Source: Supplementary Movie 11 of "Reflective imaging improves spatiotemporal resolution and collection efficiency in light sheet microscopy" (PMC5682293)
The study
The authors place samples on mirrored (aluminium-coated) coverslips in a light-sheet microscope, so that direct and reflected views are collected together, then computationally remove out-of-focus background and fuse the views by joint deconvolution. They test this on cultured cells and nematode embryos.

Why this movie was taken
It is one of the live single-cell examples for the higher-aperture version of the microscope (two 1.1 NA views, one direct and one reflected). Live human osteosarcoma U2OS cells were transfected with EGFP-tagged galactosyltransferase (GalT), a resident protein of the trans-Golgi compartment; it is the only marker, shown in grey. No drug treatment is mentioned. Left panel: ZY view (from the side); right panel: XY view of the same volume. The text available does not say whether these are projections or single planes. One volume of 60 planes was taken every 15 s, 180 volumes in all; the printed clock runs from 00:00 to 44:45 min:sec. Scale bar 5 µm.

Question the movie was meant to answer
What do the shape, position and movement of the GalT-labelled compartment look like in three dimensions over about 45 min?

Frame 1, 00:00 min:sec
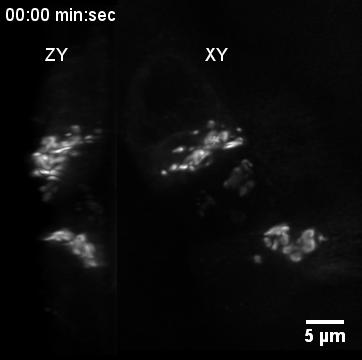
These U2OS cells carry EGFP on galactosyltransferase, an enzyme that adds galactose to glycoproteins and glycolipids passing through the trans-Golgi. In mammalian cells generally, Golgi stacks are linked side by side into a ribbon, gathered near the centrosome by dynein pulling along microtubules and held together by tethering proteins. Cargo flows through continuously and membrane leaves in carriers, while resident enzymes are retained and recycled, so the ribbon should persist as its outline shifts. The movie asks how that balance looks in three dimensions.

At the start, at least two cells hold compact, interphase-like Golgi. In the upper cell, bright plates and knots form a band about 11 µm long along one side of a faint oval rim, probably the nuclear envelope lit by a little GalT in the connected ER. The lower cell's Golgi is folded into curved, loop-like elements, probably cisternae seen at different angles. From the side, both Golgi extend several micrometres in depth, the lower one as a slanting sheet. The dimmer clusters between them may belong to cells expressing less GalT. Small separate spots could be carriers, detached mini-stacks or ribbon pieces joined by bridges too faint to see; their movement should help distinguish these.

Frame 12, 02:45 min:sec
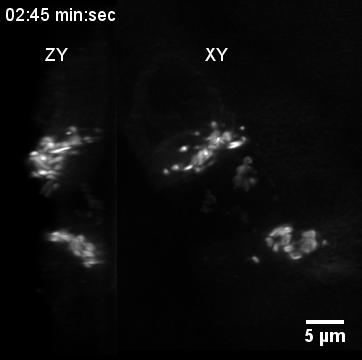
The Golgi ribbons hold their overall architecture while their subunits rearrange locally, as expected if GalT stays resident and linkers and microtubules hold the stacks in place. In the upper cell the same plates and knots persist, and most satellite spots keep their places beside the band. The spot beside the lower ribbon also stays nearby but becomes more elongated. Such staying power favours tethered ribbon pieces or mini-stacks over free carriers, since motor-driven Rab6 vesicles leaving the Golgi of other cultured cells run at about 1.2–1.7 µm per second (PMC7710357), enough to cover some 20 µm between volumes.

The dim Golgi between the two bright ones remodels most: its spread-out elements draw together over the first minute and a half or so, and it narrows from roughly 4 to 3 µm. Motor-driven gathering could do this, but so could tilting of a flat ribbon. In the lower Golgi, one lobe looks more ring-like and the other fuller, probably cisternae bending or turning. I see no clear fission or fusion.

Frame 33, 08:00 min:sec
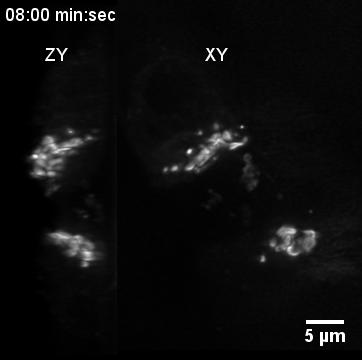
The Golgi ribbons keep their identity while their pieces creep, more like tethered stacks being pulled and turned than vesicles running on motors. The bright satellite between the upper band and its nuclear rim drifts about 0.8 µm toward the band, mostly in the first two minutes. The spot beside the lower ribbon shifts a similar distance, unevenly, and neither visibly fuses. Mini-stacks on microtubules, or on bridges too dim to see, would fit.

In the upper band, knots resolve into thinner parallel strips and the plate at one end opens into a V, probably cisternae rotating edge-on or separating. In the lower Golgi, one lobe gathers into a dense cap while the other shows a brighter rim. The dim neighbouring Golgi narrows further, to about 2.4 µm, and lengthens slightly, so tilting or stretching now seems likelier than simple gathering.

A small spot beside the lower ribbon is lost by 04:30. From 03:45 a faint spot shows above that ribbon, drops out for a few volumes and reappears within about 2 µm of the same place. This lingering looks more like a small tethered piece than a running carrier, although several objects could be passing through one site.

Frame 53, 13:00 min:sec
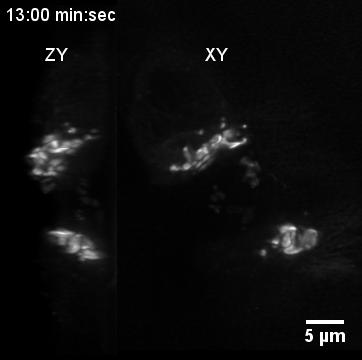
The upper cell's Golgi is linking outlying pieces to its ribbon, the clearest sign so far that these satellites belong to it rather than being passing carriers. The bright satellite beside the nuclear rim stays round until 08:45; then a stalk appears between it and the band's nearest knot, and by 09:45 the pair reads as a rod, a form it keeps. Its head hardly moves but dims as the stalk fills, as if enzyme were spreading along a membrane bridge, although a cisterna turning edge-on could look similar. At the band's far end, two separate spots become one between 11:15 and 12:15, and by 13:00 that piece seems to join the band's tip. Overlap at different depths could mimic this, so fusion is likely but unproven; photobleaching one piece and watching for refilling would test continuity.

The lower ribbon keeps its slanting depth profile while one lobe fills into a broad disc, probably a cisterna turning face-on. Its neighbouring spot moves about 0.8 µm but stays separate, and the faint spot above the ribbon stays within about a micrometre of one place. The dim Golgi shortens and looks more segmented, beside a faint thread-like structure barely above background.

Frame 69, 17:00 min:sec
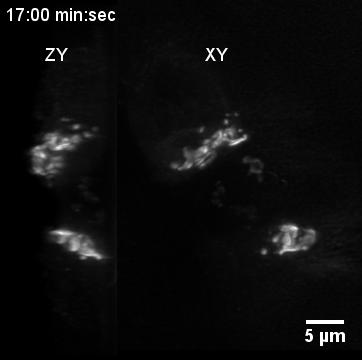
The dim neighbouring Golgi unfolds while the main cisternae of both bright ribbons keep their overall arrangement. Its segmented clump opens from about 15:00 into a curved, hook-like ribbon. The faint thread beside it, roughly 3 µm long, now shows more clearly and ends near a small spot at 17:00. It has been traceable for minutes, so it is a persistent structure rather than a fresh outflow: probably a GalT-containing tubule lying along a microtubule, or a cisterna seen edge-on. I see neither its attachment nor a carrier breaking off.

In the upper cell, the former satellite rod remains against the band but shortens and dims. Near the opposite tip, small spots regroup and briefly align as a hook at 16:15, suggesting mini-stacks or carriers sharing a track.

The lower Golgi sharpens its base into a straight bar, and from 16:15 one end of the bar projects as a short process toward the neighbouring spot, without touching it. Its deep end tapers in side view, as a flattening or turning cisterna would. Its disc-like lobe is again rim-like, so the earlier face-on turn was transient. The neighbouring spot briefly lengthens at 15:15, then rounds up, still separate.

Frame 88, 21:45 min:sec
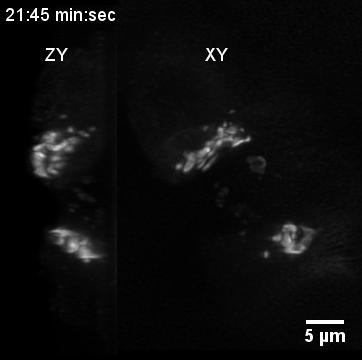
The dim neighbouring Golgi folds back on itself, showing that a small ribbon can bend and re-compact within minutes. Its hook and short tail persist to about 19:30, draw together by 20:15, and by 21:45 form a nearly closed ring about 2.5 µm across. The ends may have joined, but a curved cisterna turning face-on would look the same. The thread beside it shortens from about 20:00 to a faint remnant by 21:45; retraction, tilting or dimming could each explain this.

In the upper cell, the satellite's rod sinks into the band by about 19:30, leaving a broader lobe there, which strengthens the case for lasting incorporation. Cisternae at that end separate into clearer parallel strips. From the side they line a C-shaped curve, so the band is a bent sheet in depth, perhaps following the nucleus.

The lower Golgi draws one lobe into a pointed corner, tied to its cap by a thin strand and held to 21:45, which hints at local tension. Its base sends a process toward the neighbouring spot from 18:45 to about 20:45, then shortens it without contact. From 21:00 a faint spot moves straight away from the ribbon, about 3.6 µm in 45 s, a good carrier candidate.

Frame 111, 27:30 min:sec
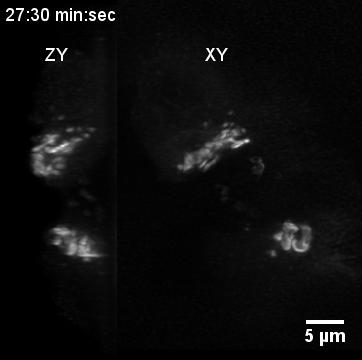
The lower cell's Golgi relaxes its pointed corner and curls that lobe into a rounded loop. The corner is already blunter by 22:45, and from about 25:30 the lobe is a U-shaped element with a dark gap separating much of it from its neighbour. If the corner marked a pull, it lasted only about four minutes. A cisterna could be rounding up as microtubule forces ease, or turning in depth. The gap does not prove fission, because thin bridges may remain. The spot beside it moves about 0.9 µm toward the ribbon, mainly from 23:45 to 25:30, still without clear fusion. The faint spot that left the ribbon now hovers 3–4 µm outside it for the whole interval, wandering within about 1.5 µm, so a small GalT-bearing piece can park in the cytoplasm for minutes.

The dim Golgi's ring narrows from about 24:30 and becomes a broken, irregular clump, so any closed loop was short-lived, although bleaching could hide faint links. In the upper cell, the side view resolves a longer, straighter strip and a row of separate satellites, suggesting cisternae aligning within a stable ribbon.

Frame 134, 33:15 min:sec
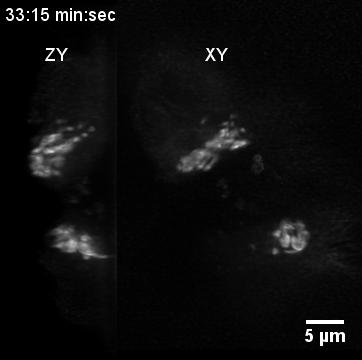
The lower cell's Golgi gathers its loop into a tighter rosette while extending a thin process, reworking the ribbon without dispersing it. The U-shaped lobe is still recognisable at 28:30, but its gap shrinks by about 30:30, leaving knots around a smaller dark centre. Cisternae folding inward or turning in depth would explain this, and it weakens fission as the reason for the earlier gap. The process appears at the ribbon's base at 28:30, varies in length, and by 33:00 forms a fine arc about 1.7 µm long reaching toward the neighbouring spot, which stays separate. Side view shows a thin tail at the same height; because both views share that axis, a tubule and an edge-on cisterna look alike.

The dim Golgi rearranges into two tiny joined loops, so its broken clump was not lasting disassembly. The upper ribbon's two halves become more distinct, joined at a narrow waist.

The faint spot outside the lower ribbon now makes saltatory runs: it moves about 4 µm outward from 28:30 to 29:15, lingers to 31:30, then returns about 4.4 µm by 33:15–33:45. Pauses and reversals suggest a carrier switching between opposing microtubule motors, at an average of only about 0.1 µm per second in its fastest run.

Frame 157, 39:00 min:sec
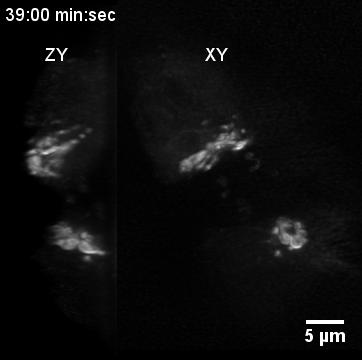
The lower cell's Golgi opens its rosette into a ring around a clearer dark centre, largely by 36:00 and sustained to 39:00, so the tighter form was only a passing arrangement of linked cisternae. Its fine arc swings and shortens into a straight process, attached at the ribbon's base and pointing at the neighbouring spot. The process lengthens again to about 1.4 µm around 37:00, comes within a fraction of a micrometre of the spot, and is down to a stub by 39:00. This looks like a dynamic tubule probing or being pulled along a track, or an edge-on cisternal extension; fusion is not supported. In side view the thin tail thickens.

The dim Golgi unfolds its paired loops into an open hook with a small separate spot nearer the upper ribbon, probably through bending or breakage of faint links. The upper ribbon keeps its long strip and row of satellites while narrowing into an arched band. Diffuse signal over the upper cell, nucleus included, keeps rising relative to its Golgi.

The faint spot, after its inward run, parks about 2 µm outside the lower ribbon, shifts slightly outward near 37:00, and is lost after 37:30. I do not see it join the ribbon.

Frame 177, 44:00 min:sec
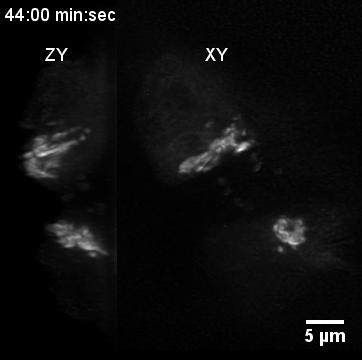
The Golgi ribbons near the end of the movie as recognisable compartments whose cisternae are still shifting, the pattern expected when GalT stays resident in stacks that are linked but flexible. In the upper cell, the separate strips of one half lose their clear gaps and draw into a mesh-like lobe, most clearly from about 43:00. The other half opens into a fork by 44:00, with one arm holding the bright plate and the other reaching into the satellites, several of which remain separate. Mini-stacks may be joining that arm through membrane bridges, although overlap in depth would look similar.

The lower ribbon keeps its ring. Its base reaches out as a straight bar in a single volume at 41:30, then shortens. In side view the sheet still slants and its deep edge still tapers to a point, but the tip swings, probably through cisternal turning. The neighbouring spot moves roughly 0.6 µm but never visibly fuses, so it behaves more like a tethered mini-stack than a free carrier. The dim Golgi's hook closes up into a small loop near 43:00, then narrows, another reversible fold.

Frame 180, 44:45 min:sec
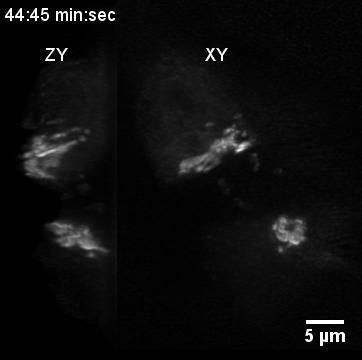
Both bright Golgi hold their arrangement through these last 45 seconds, so the linked cisternae rearrange mainly over minutes, with only small shifts between volumes. In the upper cell, the fork persists with its bright plate on one arm, while several satellites beside the other arm remain separate; lasting incorporation of these is still unproven. In side view, the same long strip and two spots beyond its deep end barely move, as expected of tethered pieces. The lower cell's ribbon keeps its ring around a dark centre and its tapered deep edge, but by 44:30 its base again sends a faint, thin process toward the neighbouring spot. The spot shifts slightly toward the ribbon and back, and no lasting junction is resolved. The dim Golgi remains a faint, narrow arc.

Across the movie, GalT stays concentrated in persistent but flexible compartments, probably through retention and recycling of the enzyme and linkage of the stacks, although diffuse signal over the upper cell has risen about threefold for reasons this marker cannot show. Nor can it show cargo flow, motor forces or membrane continuity.

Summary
Galactosyltransferase modifies cargo passing through the trans-Golgi. In mammalian cells generally, retention and recycling keep it in stacks that tethers, membrane bridges and microtubule motors join into a ribbon; how the stacks are linked is still debated (PMC6713163). These U2OS cells kept that organisation from 00:00 to 44:45, and no bright Golgi dispersed. The upper cell's band stayed beside the probable nucleus but shortened from about 12 to 10 µm, mostly by 21:45, as outlying tip pieces drew in. A satellite spot became linked to the band by a stalk at 09:45 and sank into it by about 19:30; knots resolved into strips, which partly merged into a mesh from about 43:00. The lower cell's Golgi changed most overall: from separated lobes at 00:00, through a pointed corner (about 18:00–21:45), a loop (27:30) and a rosette (33:15), to a ring that lasted from about 36:00 to the end. Its base repeatedly extended and shortened a thin process. A dim neighbouring Golgi opened and folded, from hook (17:00) to near-ring (21:45) to hook (39:00), with a faint thread beside it for roughly the first 20 minutes. Most pieces crept over minutes, probably through tethers and motors, which this marker cannot show.

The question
The movie answers partly: shape and position well, movement less so. The upper compartment is a bent band with depth, C-shaped from the side at 21:45; the lower is a slanting sheet in side view throughout and a ring from above at 39:00 and 44:45. Comparing 00:00 with 44:45 shows each bright Golgi keeping its general place while the middle Golgi and several spots shift by about 2–3 µm. One faint spot can be followed: it moved 3.6 µm away from the lower ribbon by 21:45, hovered, ran 4 µm farther out from 28:30 to 29:15, returned about 4.4 µm by 33:45, and was lost after 37:30. Its averages, up to about 0.1 µm per second, are well below the 1.2–1.7 µm per second runs of post-Golgi vesicles elsewhere (PMC7710357), but 15 s sampling hides short runs and pauses. Rotation, fusion, fission and most carrier traffic remain unresolved, because objects overlap, the projection type is unknown, and a fast carrier could cross most of the field between volumes.

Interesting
1. The lower Golgi narrows from about 7 to 4.6 µm as seen from above, while its depth stays near 7 µm. The ribbon may be compacting or curling around a centrosome, which would make the dark centre meaningful. I am confident of the narrowing, not the cause. A centrosome marker with volume segmentation, then brief dynein inhibition, would test this.

2. The ribbon's base sends a thin process toward the neighbouring spot at 16:15–17:15, 18:45–20:45, 28:30–38:30 and 44:30, while that spot moves about 3 µm and closes most of the gap without clear fusion. The spot may be a mini-stack held on a shared microtubule or a tether too dim to see. I am sure the process recurs, unsure whether it is a tubule or an edge-on cisterna. Cis- and trans-Golgi markers with labelled microtubules, and bleaching the spot, would test this.

3. Diffuse signal over the upper cell rises about threefold, starting near 12 minutes, while its Golgi changes little and blank areas hardly change. Uniform bleaching or display rescaling alone would not do this. The nuclear rim loses contrast as signal fills in over the nucleus, so simple GalT build-up in the ER is not the only candidate: soluble EGFP, autofluorescence or residual out-of-focus light could contribute. I am fairly sure of the rise, not its source. Raw intensities, an untransfected control cell and an ER marker would separate these.

